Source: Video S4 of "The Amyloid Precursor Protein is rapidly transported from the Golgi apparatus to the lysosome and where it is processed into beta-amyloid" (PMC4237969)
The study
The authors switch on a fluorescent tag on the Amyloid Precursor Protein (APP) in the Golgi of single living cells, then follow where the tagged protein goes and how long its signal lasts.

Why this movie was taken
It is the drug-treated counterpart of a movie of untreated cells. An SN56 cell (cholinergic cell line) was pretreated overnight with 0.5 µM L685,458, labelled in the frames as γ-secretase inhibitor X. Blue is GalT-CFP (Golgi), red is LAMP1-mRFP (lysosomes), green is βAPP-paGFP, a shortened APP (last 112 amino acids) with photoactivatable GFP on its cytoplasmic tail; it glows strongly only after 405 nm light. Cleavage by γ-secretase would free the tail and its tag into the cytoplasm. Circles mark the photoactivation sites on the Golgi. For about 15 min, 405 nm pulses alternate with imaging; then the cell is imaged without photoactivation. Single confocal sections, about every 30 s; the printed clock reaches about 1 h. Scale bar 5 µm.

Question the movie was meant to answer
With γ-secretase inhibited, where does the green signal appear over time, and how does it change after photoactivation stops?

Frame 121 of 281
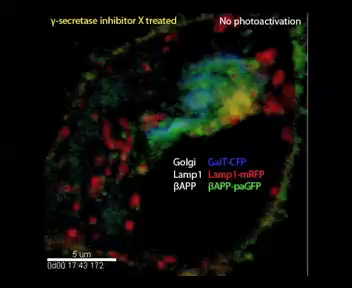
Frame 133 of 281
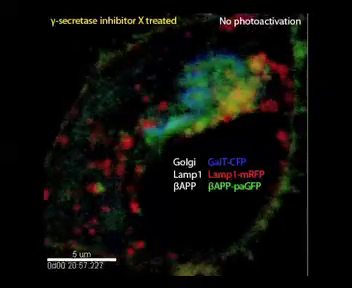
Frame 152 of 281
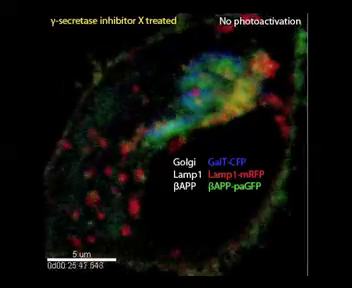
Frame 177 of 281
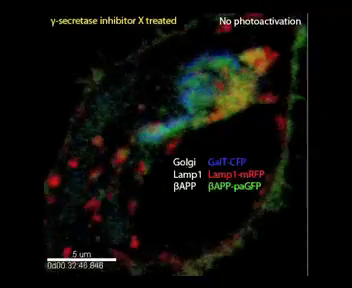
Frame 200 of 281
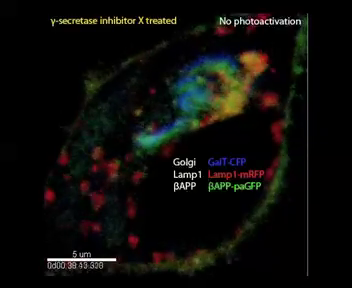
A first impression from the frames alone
A LAMP1 compartment seems to cross the Golgi ribbon slowly while staying APP-poor. Seen: a LAMP1 spot lies outside the lobe at about 21 min, touches its outer edge at about 23 min, sits within the GalT-CFP signal at 25-27 min, and reaches the hollow on the cluster side by about 29-32 min. Successive positions form a nearly straight path of roughly 4 µm in about 11 min by the scale bar. It carries little APP although it crosses the APP-rich Golgi. The notes do not describe it. Inference: this is far slower than typical motor-driven lysosome runs, so the organelle may be squeezed through a gap in the ribbon, tethered, or carried with the Golgi. It may instead pass above or below the ribbon within the section thickness, or be several different spots.

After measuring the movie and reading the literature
A lysosome slowly crosses the Golgi image
In one drug-treated cell, one small lysosome-like spot moved almost straight across the image of the Golgi at about a third of a micrometre per minute for about eleven minutes, but a single optical slice cannot show whether it went through the Golgi or over or under it.

This is one event in one cell, found in 1 of 6 movies. Two tests it needs could not be run: depth, because there is no z-stack of this cell, and mechanism, because nothing marks motors or microtubules. A third, whether Golgi light falls where the spot sits, came out essentially null.

What is seen is solid. A small LAMP1 compartment leaves the lysosomes left of the Golgi and moves across the GalT lobe towards the juxtanuclear LAMP1 cluster. It is present at 21 of 21 successive time points (frames 131-172), never steps more than 0.6 µm, and draws one line in a kymograph. It covers 3.9 µm in 10.75 min, or 4.2 µm once Golgi motion is removed, with straightness 0.85-0.89. Its own steps in random directions never went as far in 100,000 trials. It made the largest net move of 93 long LAMP1 tracks, so it is unusual even in this cell.

Arrival in the hollow is less secure. The spot fades at frames 172-174 and one reappears 0.8 µm further on.

"Crosses the ribbon" is a two-dimensional statement. The section is about 1 µm thick, enough for a half-micrometre organelle and a thin Golgi element side by side in depth. GalT signal at the spot is only 3.8±2.4 below the same place at other times, and its contrast is what overlap over a bright background gives. I first read a shortfall here; a better control removed most of it. Green is lower than at all 114 shifted copies of the path, which supports "APP-poor" and mildly favours passage between Golgi elements, though colour compression could contribute. I put over-or-under ahead of a gap, 60 to 35.

Speed in the Golgi frame halves near the lobe edge, from about 0.7 to 0.3 µm/min, and then stays constant. Resistance, tethering or crowding would all fit, and so would chance in a single track. Sampling every 32 s hides short fast runs, so "far slower than motor runs" applies to net speed only.

Five other movies gave no second case; one automatic hit was a lysosome riding a moving Golgi fragment. Detection was poor in several of them.

The paper does not report or plot it in the passages and figures I opened, including Figure 4 for this condition. The nearest opened paper tracks directed and confined LAMP1 organelles and shows ER tethering near the nucleus. What remains new is one slow, directed lysosome track overlapping a Golgi lobe: well measured, of a familiar kind, cause untested.

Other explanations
(1) Over or under the ribbon within the section. For: no hole in GalT in the kymograph, blue contrast as plain overlap gives, section about 1 µm. Against: green deficit, 0 of 114 shifted copies as low. About 60%. (2) Through a ribbon gap. For: green deficit; speed halves near entry. Against: blue test null. About 35%. (3) Carried by Golgi movement. Against: net motion grows to 4.2 µm after correction. <3%. (4) Several spots. Against: 21 of 21 points without a jump; open for the hand-over at 172-176. 5% before, 35% for the last leg. (5) Wandering that looks straight. Against: 0 of 100,000 random-direction trials, rank 1 of 93; it was picked because it looked striking. <3%. (6) Compression or splice artefact. Against: present through every refreshed image. <2%. Squeezing, tethering and slow or intermittent motor runs cannot be separated; 32 s sampling hides short fast runs, so only net speed is known.

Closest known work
Nearest opened: PMC8316374: LAMP1-RFP endolysosomes in U-2 OS cells, tracked at 10 frames/s and classed as confined, free or directed along microtubules; SNX19-ER contacts restrict motility and keep a perinuclear pool. Same: directed LAMP1 motion and restriction near the nucleus. Differs: 20-60 s movies, ER not Golgi. PMC11239851 (opened): LAMP1 lysosomes closely apposed to dispersed Golgi through GRASP65 in keratinocytes. Same: lysosome-Golgi apposition. Differs: dispersed Golgi, no passage seen in the passages read. PMC3200357 (opened): LAMP1 and Rab7 vesicles moved by motors, <1 µm/s. Same: LAMP1 tracking. Differs: fast, no Golgi. PMC8938454, PMC8938451, PMC10830484 (not opened, abstracts): dynein-linked retrograde lysosome transport. Left as new: only one 11-min slow directed track that overlaps a GalT lobe.

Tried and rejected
Against the reading: (a) GalT shows no clear dip (-3.8±2.4; 6% of shifted paths as low), and my earlier bleed argument for a 27-level shortfall fell when bleed was measured over bright blue background, +4 to +14. (b) The nearest-peak tracker jumped off after frame 172, and the red-minus-green tracker shows the gap at 172-176. (c) 0 of 5 other movies repeat it. (d) The S3 hit moves with a GalT fragment. (e) Slowing is one step in one track and less sharp in other windows. Rejected as causes: Golgi drift, splicing, random wandering.

